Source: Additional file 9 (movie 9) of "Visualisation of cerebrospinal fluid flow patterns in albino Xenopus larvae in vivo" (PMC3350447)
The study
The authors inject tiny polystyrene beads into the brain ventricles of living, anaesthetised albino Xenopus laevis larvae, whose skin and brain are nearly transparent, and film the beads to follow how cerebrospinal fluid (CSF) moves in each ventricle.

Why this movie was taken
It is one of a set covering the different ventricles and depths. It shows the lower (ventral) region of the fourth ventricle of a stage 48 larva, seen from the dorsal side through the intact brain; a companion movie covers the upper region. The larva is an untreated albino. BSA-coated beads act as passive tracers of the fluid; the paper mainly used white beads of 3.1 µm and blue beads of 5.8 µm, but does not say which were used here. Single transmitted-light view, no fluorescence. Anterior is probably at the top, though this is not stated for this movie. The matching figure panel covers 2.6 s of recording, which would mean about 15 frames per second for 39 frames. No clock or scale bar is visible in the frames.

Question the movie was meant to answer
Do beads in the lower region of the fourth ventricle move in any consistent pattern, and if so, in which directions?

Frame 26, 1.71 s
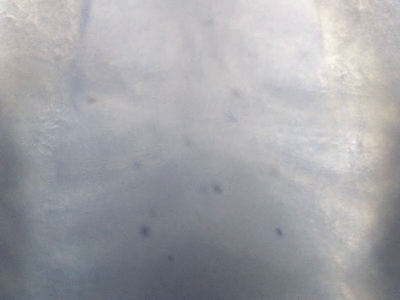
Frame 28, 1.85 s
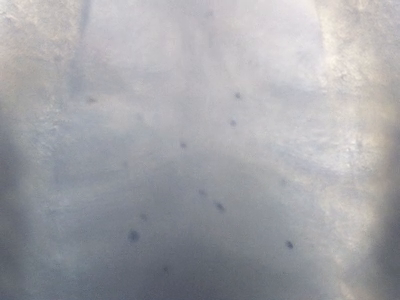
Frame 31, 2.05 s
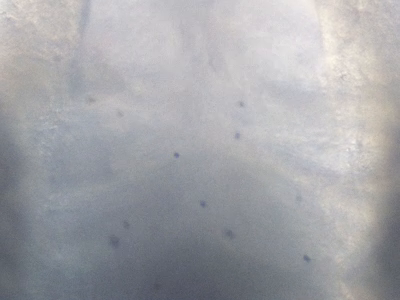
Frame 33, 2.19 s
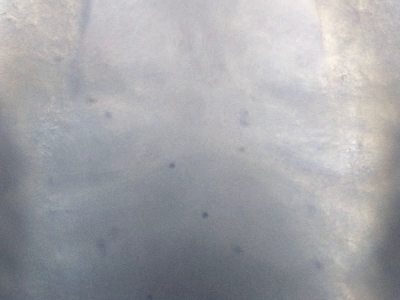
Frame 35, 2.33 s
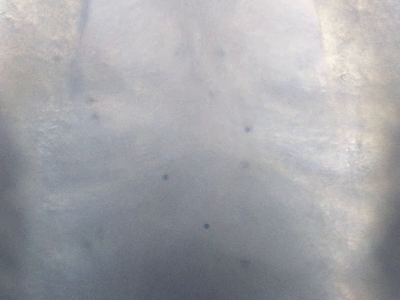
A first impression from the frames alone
A fast particle overtakes a newly arrived, almost stationary bead. Seen: at frames 26-28 a faint bead sharpens almost in place while the elongated particle passes a few bead widths away at roughly 8-9 small-panel pixels per frame. The new bead then speeds up to only about 5-6 pixels per frame. It stays slower than the elongated particle was over the same stretch of midline. An early crisp bead (frames 4-12) also crossed this stretch at about 5-6 pixels per frame. Slow entry is therefore not confined to the central dividing zone; it also occurs inside the fast posterior stream. Inference: fluid with little horizontal momentum enters from another depth over a long stretch of midline and is dragged along by a faster layer, which means strong vertical shear. The notes record the bead appearing in place but not the overtaking or the lasting speed mismatch.

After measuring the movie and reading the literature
Beads start slow at midline, speed up unequally
In a tadpole hindbrain ventricle, beads that come into view at the midline start almost still and then speed up; one stays slower than a particle passing about 15-25 µm to its side, and whether depth or sideways position causes that gap cannot be told from this view.

What cannot be shown comes first. Depth was not measured, the named pair is separated sideways as well, and strong vertical shear at this spot is therefore unproven.

The event itself is real. A bead fades in at the posterior midline at frame 26 at under 2 px/frame, an elongated particle passes at 9.1, and the bead levels off at 6.1-6.5. Fit errors are far smaller than the gap.

It is less unusual than described. All 6 of 6 counted midline entries started at about a third of their peak speed or less, and the elongated particle is one of them. It came in 14 frames earlier and 75 px further forward, so it had already sped up. The two are 14-23 px apart sideways, in a region where speed changes steeply across the midline. The early bead offered as a second slow case ran at 6-7.5 px/frame, only 0.5-0.9 faster than the new bead beside it, and matched the elongated particle where their paths neared. The original comparison also drew on sheets of two scales.

Does depth matter? The evidence is mixed. Of 7 pairs of tracks passing within 5 px, 3 disagree by more than 3 px/frame and 3 agree within 1.2. The clearest disagreement is one bead drifting slowly left and another running backward at over 6 px/frame, 3 px and 14 frames apart; it uses the start of a faint track, and a slow local change was not excluded. Repeat passages agree, but only on the right side was this tested.

Independent support comes from the upper-level movie, which aligns to within half a pixel, suggesting the same animal. There, two tracked beads run forward over ground where floor beads run backward. One bead followed frame by frame slowed from 13 to 2 px/frame and faded, near where floor beads come in just left of the midline. I infer that fluid sinks there. Nothing comparable was followed at the named bead's own entry point, and most hand-seeded beads in that movie were lost.

So slow entry along the midline is seen in this one larva; arrival from above is inferred; a mixture of depth and sideways position most likely explains the speed gap, but sideways position alone remains a serious rival. Fluid 'dragged up to speed' is wrong, since inertia is negligible at this scale.

The source paper reports the opposed streams and plots these starts without comment. OCT work shows a fast circulation in the posterior fourth ventricle from the side. What is left is a small addition: inflow spread along roughly 80 µm of midline, its rear end resting on one bead. Two-plane tracking would decide it.

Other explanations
Sideways gradient within one plane as sole cause of the pair's mismatch (about 30%). FOR: at y=205 speeds are 7.3 (x=183), 4.9 (203), 6.0 (210), 9.6 (219), 9.0 (257); beads 8 and 31 differ by only 0.5-0.9 px/frame at 7-11 px. At f21 beads 26 and 21, filmed together 15.3 px apart, differ by over 8 px/frame, so such steep differences exist at one time, though they too could be depth. AGAINST: 12/21 at 3.2 px.

Change of flow in time (about 5%). AGAINST: fast changes absent; 3 of 3 right-side repeats agree within 1.0 px/frame. Slow or local change on the midline or left is untested and could explain 12/21.

Particle shape or size (under 5%). AGAINST: round bead 13 reaches 9.3 px/frame; elongated 27 shares its path and speed.

Wall or cilia contact then release (about 3%). FOR: slow start. AGAINST: same smooth acceleration in 6 of 6 counted beads.

Tracking or compression artefact (about 1%). AGAINST: both particles visible frame by frame.

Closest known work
Nearest: PMC3350447 (source; opened): same movie, opposite dorsal and ventral flows. Left as new: only the measured slow start of 6 of 6 midline entries and the unequal later speeds.

PMC6470164 (opened in part): Xenopus OCT, mid-sagittal; posterior fourth ventricle holds the largest, fastest field (FF5), counter-clockwise, ventral side backward. Same turnover from the side; no midline entry or shear in passages read.

PMC7731788 (passages): X. tropicalis stage 46, median 33.2 µm/s posterior and 11.8 anterior fourth ventricle (Fig 2 legend). Differs in species, stage and view.

PMC3848805 (passages): motile cilia at ventral midline, rhombomere boundaries and choroid plexus; fast bead tracking; no overtaking in passages read.

PMC12344991, PMC9495466, PMC7017332: abstract openings only, not opened.

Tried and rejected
Depth shear from the named pair: rejected, 14-23 px sideways offset. My earlier 8-against-31 difference of 3.4 px/frame: withdrawn, it used suspect frame 4; from f7 it is 0.5-0.9. Sharpness as depth gauge: rejected; bead 13 sharp and fast, 31 sharp and slow, and shape lowers the ratio. Rotation of the elongated particle (about 20 to 45 degrees, f17-28): unusable without out-of-plane tilt. Fast whole-flow change: not found. Near-crossings in movies 7 and 8: not used, links unreliable. Hand-seeded following in movie 8: 1 of 5 seeds (A, B, C, F, G) could be followed; a sixth, E, was misplaced.

